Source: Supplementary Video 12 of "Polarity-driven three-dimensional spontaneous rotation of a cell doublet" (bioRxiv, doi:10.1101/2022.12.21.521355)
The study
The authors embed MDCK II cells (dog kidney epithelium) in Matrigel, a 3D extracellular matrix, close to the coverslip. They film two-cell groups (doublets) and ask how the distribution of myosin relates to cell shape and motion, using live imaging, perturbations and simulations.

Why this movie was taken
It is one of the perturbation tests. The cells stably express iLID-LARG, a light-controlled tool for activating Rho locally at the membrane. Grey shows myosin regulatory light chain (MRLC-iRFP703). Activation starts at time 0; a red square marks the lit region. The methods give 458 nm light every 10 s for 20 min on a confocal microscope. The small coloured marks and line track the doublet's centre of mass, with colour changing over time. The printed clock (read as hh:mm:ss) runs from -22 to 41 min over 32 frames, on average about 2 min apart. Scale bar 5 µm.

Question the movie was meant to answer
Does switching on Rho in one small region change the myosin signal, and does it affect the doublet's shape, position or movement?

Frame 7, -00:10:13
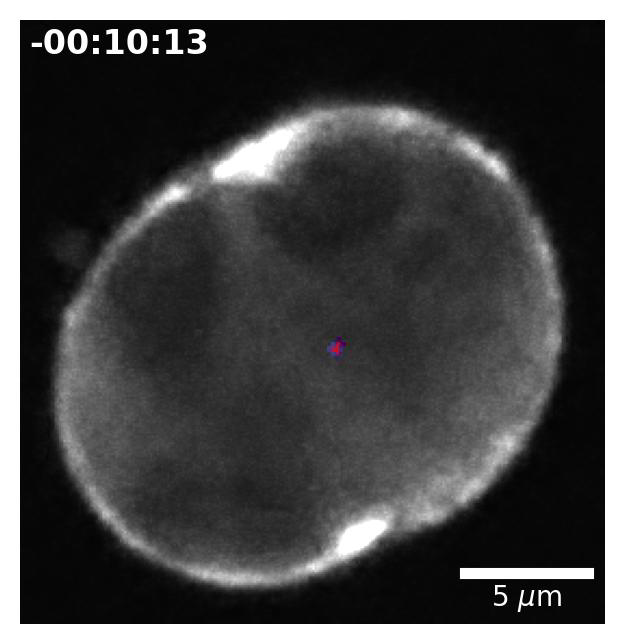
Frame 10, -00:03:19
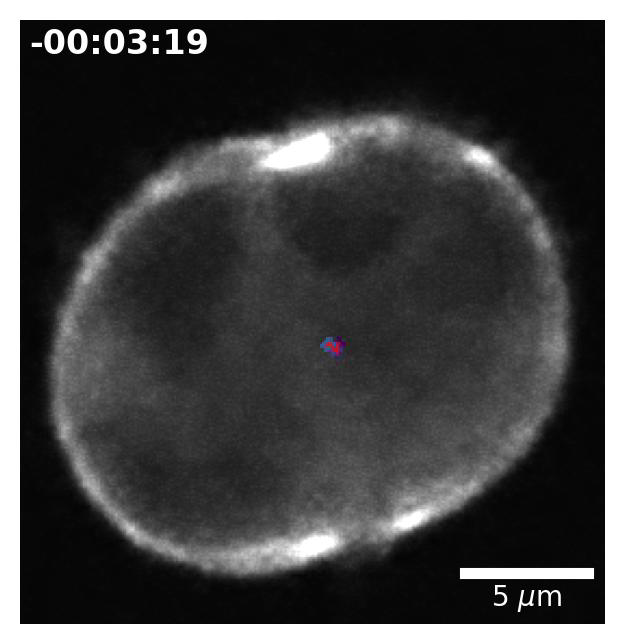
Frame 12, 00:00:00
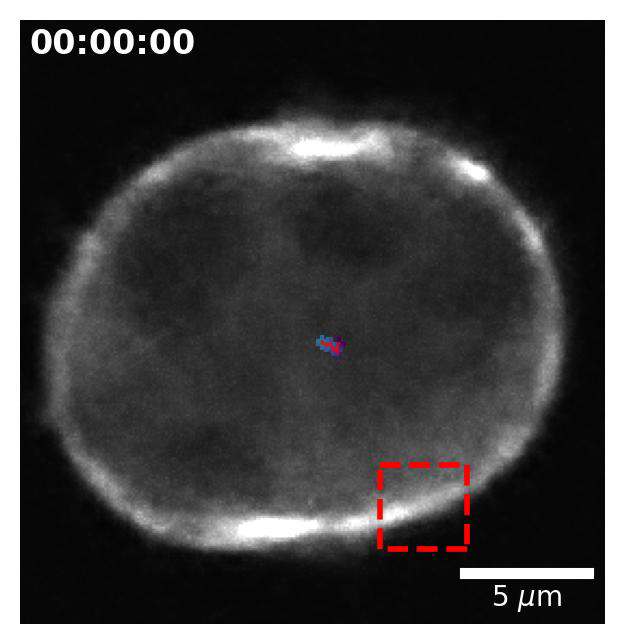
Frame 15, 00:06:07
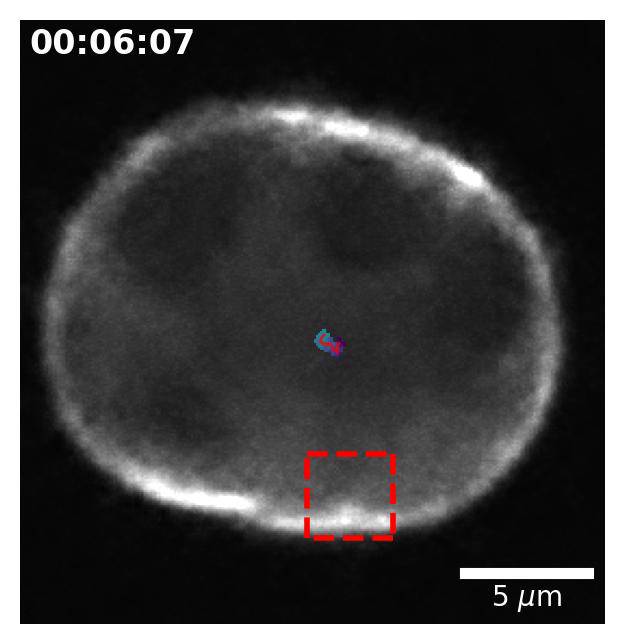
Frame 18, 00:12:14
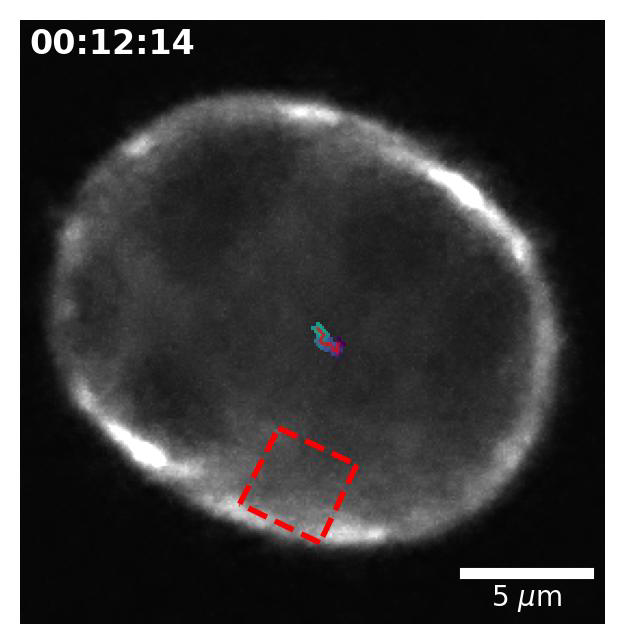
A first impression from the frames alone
A nearly stationary cortical MRLC patch is caught up by the turning cell and becomes its next trailing cluster. A small patch stays at almost the same lab-frame place from about -10 min into the light period, while contact and cell contents turn clockwise. The old compact cluster spreads into a broken band reaching this patch (04:04-06:07). By 08-12 min the strongest myosin is at the patch, and the remnant of the old cluster is a weak focus behind. The trailing site therefore seems to advance by handing over to a pre-existing, possibly matrix-held patch and not by smooth travel. The notes saw the still patch and the band splitting but did not link them as a handover. A similar event occurs later in the other cell, which makes chance less likely. Anchoring to matrix is inference.

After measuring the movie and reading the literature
Turning cell's myosin cluster jumps to waiting spot
In one turning pair of kidney cells, a small myosin spot at the cell edge stayed almost in place while the cell turned past it, and the bright myosin cluster at the rear then faded where it was while that waiting spot became the new cluster; a sharp jump of this kind was rare elsewhere.

What is missing comes first. Whether the still myosin spots are held by the matrix cannot be tested here: myosin was not filmed with an adhesion marker, and the VASP movie did not support fixed adhesions. Nor can 2-min frames exclude sliding.

What is seen is one clear sequence in one cell. A pair of MDCK cells turns in Matrigel with a bright myosin cluster near each end of the contact. Ahead of one cluster a small patch stays at 313-318 deg from -14.5 to 12.2 min while the interior turns 41 deg, about 5.7 um at the rim. It moves about 1 um inward with the membrane, so it is not a camera pattern. Between 4 and 6 min the strongest myosin jumps from 276 to 316 deg; the old sector fades, the patch sector gains, and a remnant stays behind. Of four still patches ahead of this cluster, three became the strongest point in turn, but only one step of 23 was sharper than 15 deg. A similar shift in the other cell is visible by eye, but its tracked cluster never steps more than 12 deg.

The stillness is broader than the jump. With clusters masked, fine cortical myosin follows the lab frame (r 0.50) and not the turning cell (0.07), while the interior clearly rotates. At short lags the same holds in 4 of 4 unperturbed SV7 doublets and in the SV10 doublet; at a longer lag one SV7 doublet is ambiguous. Light is not needed for the stillness; its effect on the timing of this handover is untested.

Handover as the general way of travelling is not supported. In SV7 5 of 294 steps exceed 15 deg, and here the arc centroid moves smoothly. Clusters linger slightly longer where texture was already bright, as a pooled effect only: 2 of 9 tracks are individually below 0.05, and the focal cluster shows none (r 0.12, p 0.46).

The reading I favour, at about 60%, is that foci form ahead, stay nearly still, and are taken up by the trailing cluster. The source paper draws myosin converging on the cluster but, in what I read, does not describe lab-fixed patches or replacement. In rotating Drosophila egg chambers, stationary adhesions are known to be partly subsumed by a sliding rear one (PMC8610420). This is a new case of that kind. Faster imaging with paxillin and photoconverted myosin would decide.

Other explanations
1. The old cluster slides along the cortex into the patch, or spreads and merges with it (about 25%): for, the bridging band, smooth centroid and 2-min sampling; against, the remnant at 261-273 deg and brightening in place.
2. Fixed optical pattern or static brightness modulation (about 5%): against, the patch follows the inward-moving membrane and texture persistence decays to zero; for, a weak signal near 311-318 deg remains after the cluster has left, and static modulation could also give the dwell correlation.
3. Light effect on this handover (about 5%): the patch predates light by at least 14 min and still texture occurs without light, but the handover falls 4-12 min after light onset and there is no dark control.
4. Clusters entering the confocal slice from above or below (about 5%): no z data in this movie; hard to fit with long-lasting fixed positions.

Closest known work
Nearest, opened: PMC8610420, follicle cells of the rotating Drosophila egg chamber. Front-forming adhesions and actomyosin segments stay stationary on the substrate and usually dissolve near the rear; a distinct rear adhesion slides with the trailing edge; about 20% of stationary adhesions are subsumed by sliding ones, and 74% of sliding ones merged with at least one stationary one. Same: stationary sites ahead of a trailing structure that takes them up, in a rotating epithelium. What is left as new: the setting (compact cortical cluster, two mammalian cells, 3D gel) and one event where the myosin peak jumps to a waiting patch. Differs: adhesions were imaged there, not here.
Abstract only: PMC12849310 (retrograde actomyosin flow in detached Dictyostelium), PMC7877910 (cortical stress fibres), PMC4932180 (still and rotating myosin clusters in cytokinetic rings).
Searches reach only open titles and abstracts and did not return the journal version of the source paper.

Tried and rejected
First dwell-versus-texture tracker jumped between clusters; discarded and redone with constrained tracks. Adhesion anchoring through VASP: not supported, partly contrary. Claim of a second measured handover in the other cell: withdrawn to by-eye, because its tracked steps never exceed 12 deg and its spot moves about 2 um radially. Fixed-pixel artefact: tested and rejected. SV9 and SV14: too sparse. Frames 1-3 left out of perimeter statistics (mask merged with an image border or scale bar). In SV7 turning was judged from cluster shift, not from the interior. No further test was run after the first submission: all 40 calls were used.

